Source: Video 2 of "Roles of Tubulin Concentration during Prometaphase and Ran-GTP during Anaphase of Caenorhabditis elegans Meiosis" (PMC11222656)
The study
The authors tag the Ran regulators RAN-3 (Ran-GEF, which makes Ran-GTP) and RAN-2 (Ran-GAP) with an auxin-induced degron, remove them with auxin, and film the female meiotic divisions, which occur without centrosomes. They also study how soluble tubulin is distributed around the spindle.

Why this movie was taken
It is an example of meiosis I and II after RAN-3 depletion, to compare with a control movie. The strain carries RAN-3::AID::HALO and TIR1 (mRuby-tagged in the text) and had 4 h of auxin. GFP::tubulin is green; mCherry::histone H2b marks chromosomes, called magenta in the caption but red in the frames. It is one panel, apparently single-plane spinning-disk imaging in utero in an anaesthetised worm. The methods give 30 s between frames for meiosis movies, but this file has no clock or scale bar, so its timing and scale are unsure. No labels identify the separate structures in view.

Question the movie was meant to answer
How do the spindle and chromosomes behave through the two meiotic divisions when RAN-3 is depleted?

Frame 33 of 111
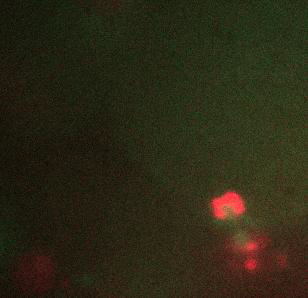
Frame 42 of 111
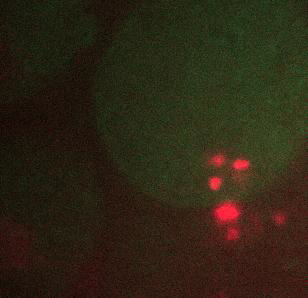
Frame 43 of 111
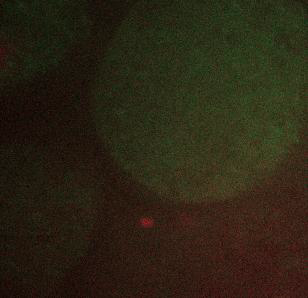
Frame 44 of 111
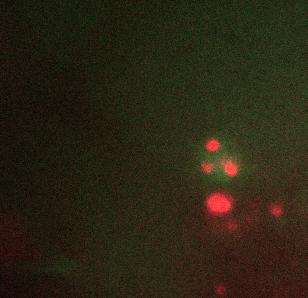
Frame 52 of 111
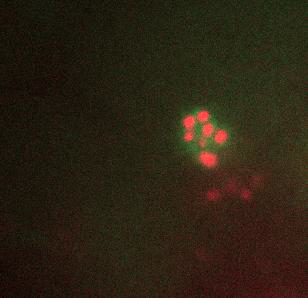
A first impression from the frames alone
The two sister sets individualise at different times: the outer one stays compact until it meets the tubulin cloud. Seen: the retained set opens from a horseshoe (frame 33) into separate bodies (frames 35-44), while the outer set stays one dense mass until frame 48. It is smaller at frame 51 on contact with the cloud, and about nine or more bodies are visible in the array by frame 60. Inference: the two sets left the same spindle together, so a cell-wide clock alone would not predict the lag. Exposure to oocyte cytoplasm, to meiosis II microtubules, or to factors kept out of the polar-body bulge may drive the loosening. If so, a partly isolated compartment formed before it reopened.

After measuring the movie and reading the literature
Outer chromosome set stays clumped until spindle contact
In one worm egg whose first polar body failed, the chromosomes that stayed inside had spread apart while the outward-pushed set was still a clump, and that clump broke up at about the time it moved back to the second-division spindle.

Two tests the claim needs did not support it. No z-stack or membrane marker exists, so stacked, already separated chromosomes and an open bulge cannot be excluded. And V4, the one control movie reaching this stage, shows no lag: its polar-body set splits into two at 38-40 min, the retained set at 39-40 min.

What is seen is one event in one RAN-3-depleted egg. After anaphase I the retained homologue set is one mass at frames 28-29, a horseshoe at 33, and separate bodies from 34-35. The outer set is out of focus at 33-41 and cannot be judged. At 44-48 it is nearly as sharp as the resolved retained bodies, and is one solid body of 469-489 px, about three single-body areas. The tubulin cloud reaches it at 49-50, and by 51-52 its area has halved. The array then holds about 9, 10 and 12 bodies at frames 52, 60 and 63; two sets of six would give twelve.

Two measurements weaken the link to contact. The core has already shrunk by 20% at frame 49, when neighbouring green has only risen from 46 to 53. From 48 to 50 the core shrinks 38% but total red only 10%, with haze beside it doubling: chromatin was redistributed or tilted out of the plane. Break-up and a changed optical section both fit. Clipped red hides the inside of the clumps.

The biology is mostly ordinary. Clumped polar-body sets beside separated meiosis II chromosomes appear in control Fig 2A and undepleted Fig 1C, though V4 shows that clumping is not universal. The likely account is that the outer set behaved as polar-body chromatin, then broke up as it was drawn into the spindle region. Microtubules, meiosis II cytoplasm and an ending isolation are all untested causes; a compartment that closed and reopened is inference.

The source paper reports the merging (5/16 depleted, 1/10 without auxin, not significantly different) and cites this movie for it. I found no comment on when the two sets separate. The nearest other paper opened, PMC7571700, describes furrows that pinched together, regressed and released chromosomes in 3 of 11 katanin-depleted oocytes. What remains new is the order of separation in a single egg: real at 44-48, unexplained, and of modest interest.

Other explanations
1. Projection or section effect: bodies already separated and stacked in z look like one mass, and a change of plane or tilt at 49-52 makes it appear to break up. For: single plane, clipped red, red conserved to 90% while the core shrinks 38%, haze doubling, plane shifts. Against: area steady over 44-48 in focus, with retained bodies resolved in the same frames. About 25%.
2. The outer set was on its own slightly later schedule, with contact a coincidence. For: n = 1 and core loss starts as early as contact. About 15%.
3. A RAN-3-specific failure of the outer set to separate. Against: the retained set of the same egg opens and undepleted stills show clumped sets. For: V4 control has no lag. About 5%.
Within the best explanation, pulling by microtubules and exposure to meiosis II cytoplasm predict the same frames and cannot be told apart here.

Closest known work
PMC11222656 (source; passages read, figures viewed): same movie, merging reported, clumped normal polar bodies visible. Left over: the relative timing of separation.
PMC7571700 (nearest other paper; passages read): in 3 of 11 MEI-1-knockdown oocytes furrows pinched together, regressed and released chromosomes into the oocyte. Same: a closed or nearly closed polar body reopens. Differs: apolar mutant spindle; no timing of clump break-up in the passages read.
PMC4412107 (passages read): polar bodies used as markers beside metaphase II spindles; no re-entry in the passages read.
PMC10156168 (passages read): polar body failure after PLK-1 disruption; no comparison of the two sets in the passages read.
PMC11042349 (preprint of the source): not opened.
What is left as new: one egg in which the retained set is resolved while the outer set is still one mass, with break-up near the time of contact.

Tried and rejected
Texture inside clipped red masses from blue and green: too little range. Counting bodies inside clumps: fails on the retained clump, so not used. Frames 33-41 as evidence of compactness: rejected, out of focus. Green as a test of isolation: lower outside than inside, but cannot tell a closed bulge from the edge of the egg. Contact before shrinkage: not shown; the core shrinks at 49 with green only 46 to 53. Shrinkage as pure break-up: not shown; red is mostly conserved into haze to frame 50. Control repeat in V4: came out against. Searches on individualisation and polar-body isolation: no direct match in titles and openings.

